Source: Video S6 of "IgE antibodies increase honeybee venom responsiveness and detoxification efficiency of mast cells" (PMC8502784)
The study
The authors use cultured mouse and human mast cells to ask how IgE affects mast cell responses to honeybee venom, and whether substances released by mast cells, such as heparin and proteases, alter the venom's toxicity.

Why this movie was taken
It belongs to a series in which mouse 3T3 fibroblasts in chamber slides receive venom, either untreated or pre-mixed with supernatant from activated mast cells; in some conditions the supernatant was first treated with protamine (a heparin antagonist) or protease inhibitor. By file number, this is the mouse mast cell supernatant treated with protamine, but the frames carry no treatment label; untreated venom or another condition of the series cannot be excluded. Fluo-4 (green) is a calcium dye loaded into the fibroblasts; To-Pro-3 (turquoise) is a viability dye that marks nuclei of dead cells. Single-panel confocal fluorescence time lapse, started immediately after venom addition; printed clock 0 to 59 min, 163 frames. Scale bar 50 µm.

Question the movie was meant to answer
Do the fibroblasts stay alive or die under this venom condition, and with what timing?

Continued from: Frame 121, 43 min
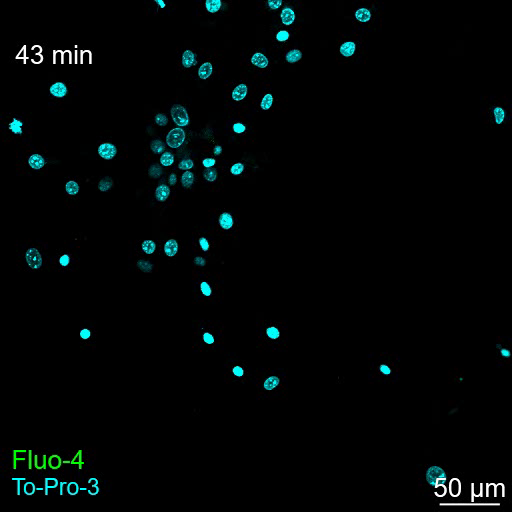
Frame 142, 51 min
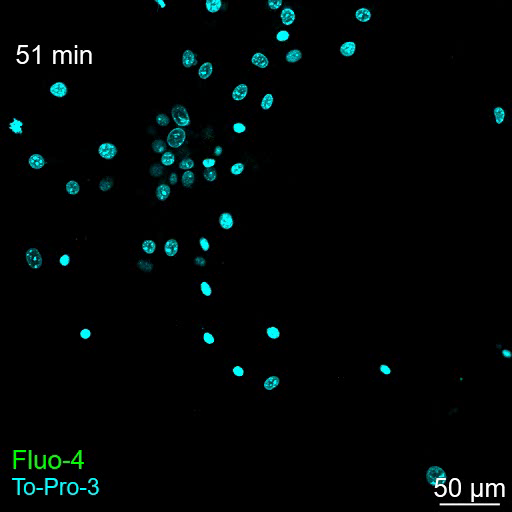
The fibroblast layer stays at its lytic endpoint from 43 to 51 minutes. No further nucleus convincingly takes up To-Pro-3, and none clears it, so the breached membranes show no sign of resealing. This quiet stretch suggests that few survivors remain, though a cell that excludes To-Pro-3 and has little Fluo-4 signal would still be nearly invisible.

The few Fluo-4 specks at the gap-facing side of the crowded interior flicker but hold their level through 51 minutes, when the traces of cells breached earlier have long gone. They are too weak to report a calcium response, but their persistence keeps open the possibility of an intact cell there.

Nuclei in the crowded interior shift by only about 0.5–1 µm, while those at the gap edge hardly move. Slight local relaxation of the dead layer is possible, but this is close to the limit of what can be resolved. The loosely attached dead cell at the far edge slips about 1–2 µm farther and dims. Chromocentres and the star-shaped chromatin persist, with no visible DNA fragmentation.

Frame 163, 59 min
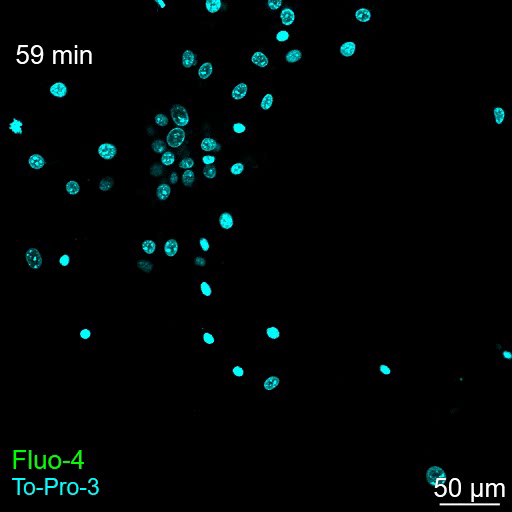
At least one more fibroblast at the gap-facing side of the crowded interior loses its barrier only around 53–55 minutes. The weak Fluo-4 specks that had persisted there rise two- to threefold at 53 minutes, a frame or so before a nucleus shows faintly at 54. By 55 To-Pro-3 clearly marks it and its chromocentres, and the grains then fade. Calcium entry just ahead of the breach is the probable reading, though movement into focus could also reveal both signals.

Two stained nuclei below it shift about 2–3 µm toward it, one of them the nucleus that appeared near 40 minutes. A small, bright, long-stained nucleus on its gap side dims and is displaced as the new one emerges beside it. The failing cell probably contracts or collapses, pulling on its dead neighbours.

Elsewhere nuclei stay stained and unfragmented, without recovery. Most fibroblasts thus lost integrity within the first minute or two, with a few delayed by nearly an hour. That fits venom with no effective neutralisation, which is probably what this movie shows.

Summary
The 3T3 fibroblasts lived or died by whether their plasma membranes held. From other work, melittin permeabilises cells within a minute (PMC5596576) and phospholipase A2 assists; melittin pores probably acted here. At the start, most cells held dim Fluo-4 around nuclei that excluded To-Pro-3. In the frames stamped 0 minutes, cytoplasmic Fluo-4 largely disappeared and To-Pro-3 stained most visible nuclei; in at least one gap-edge cell, Fluo-4 fell before nuclear staining became visible. No layer-wide calcium rise was seen, but individual late cells brightened before or as they failed: the top holdout in the first minute, a top-edge cell at 3–4 minutes, another up to 28, and an interior one at 53. Granular Fluo-4, probably in organelles, mostly faded over minutes and lasted until about 15–17 minutes in the slowest cells. Stained nuclei condensed over the first 8 minutes, by 40–60% in area in many gap-edge cells and about 20% in others. Parts of the layer converged inward, mainly before 8 minutes, and most small cells across the gap left the focal plane within two minutes, probably by detaching. Stragglers followed at 3–8 and 13–15 minutes, near 29 and 33, and probably near 36, 40 and 54. No stained nucleus convincingly cleared To-Pro-3 or fragmented, which favours lasting lysis over apoptosis.

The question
The fibroblasts die. Of about 45 nuclei bright at the end, roughly 70–80% as many are bright in the last frame stamped 0 minutes, about 80% by 2 minutes, 90% by 6 and nearly all by 17. Later frames are about 22 s apart, so the six frames stamped 0 may span up to two minutes. The tail is less certain: some late nuclei may have moved into focus, cells that left the focal plane are not counted, and survivors with little Fluo-4 are nearly invisible. The condition is probably untreated venom, not protamine: the files before this one show mast cells, and this is the first of four fibroblast movies. In the next file, probably venom mixed with plain mast cell supernatant, no fibroblast nucleus stains in 59 minutes. In the third, probably with protamine, nuclei stain from about 20 minutes and most by 28; in the fourth, probably with protease inhibitor, staining is gradual from about 16 minutes. If so, supernatant protects and either treatment weakens protection without restoring this speed. Conditions are inferred from file order, with one field each.

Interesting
1. Crowded interior cells supplied many of the late deaths, some after 30 minutes. Neighbours may shield them or deplete venom, or their membranes may resist. The crowd itself was tightened by the inward movement. Delay is fairly sure; its cause is a guess. Z-stacks across seeding densities, a whole-cell marker and labelled melittin would separate shielding, resistance and focus.

2. Granular Fluo-4 outlasted cytoplasmic dye, by very different times in different cells. Surviving fibroblasts in the next file lost only about a fifth of their Fluo-4 by 6 minutes and 60% by 17, so bleaching or export contributes but cannot explain the early loss. Organelle membranes may fail later than the plasma membrane, or lose calcium first. Mitochondrial and ER markers and a calcium-insensitive dye would test this.

3. Local groups of dead cells moved inward while many neighbours stayed still; one nucleus travelled over 40 µm in all, mostly by 6 minutes. Residual tension, or calcium-triggered contraction, may pull on loosened adhesions. Convergence from opposite sides argues against uniform flow, but local flow could contribute. Blebbistatin, calcium-free medium, adhesion markers and fiducial beads would discriminate.

4. Nuclei shrank after lysis to very different degrees without fragmenting. Ions entering through the breach may compact chromatin, or nuclei may shrink as their contents leak. The shrinkage is sure, its cause a guess. A pre-loaded DNA dye, with and without calcium and magnesium in the medium, would test it.

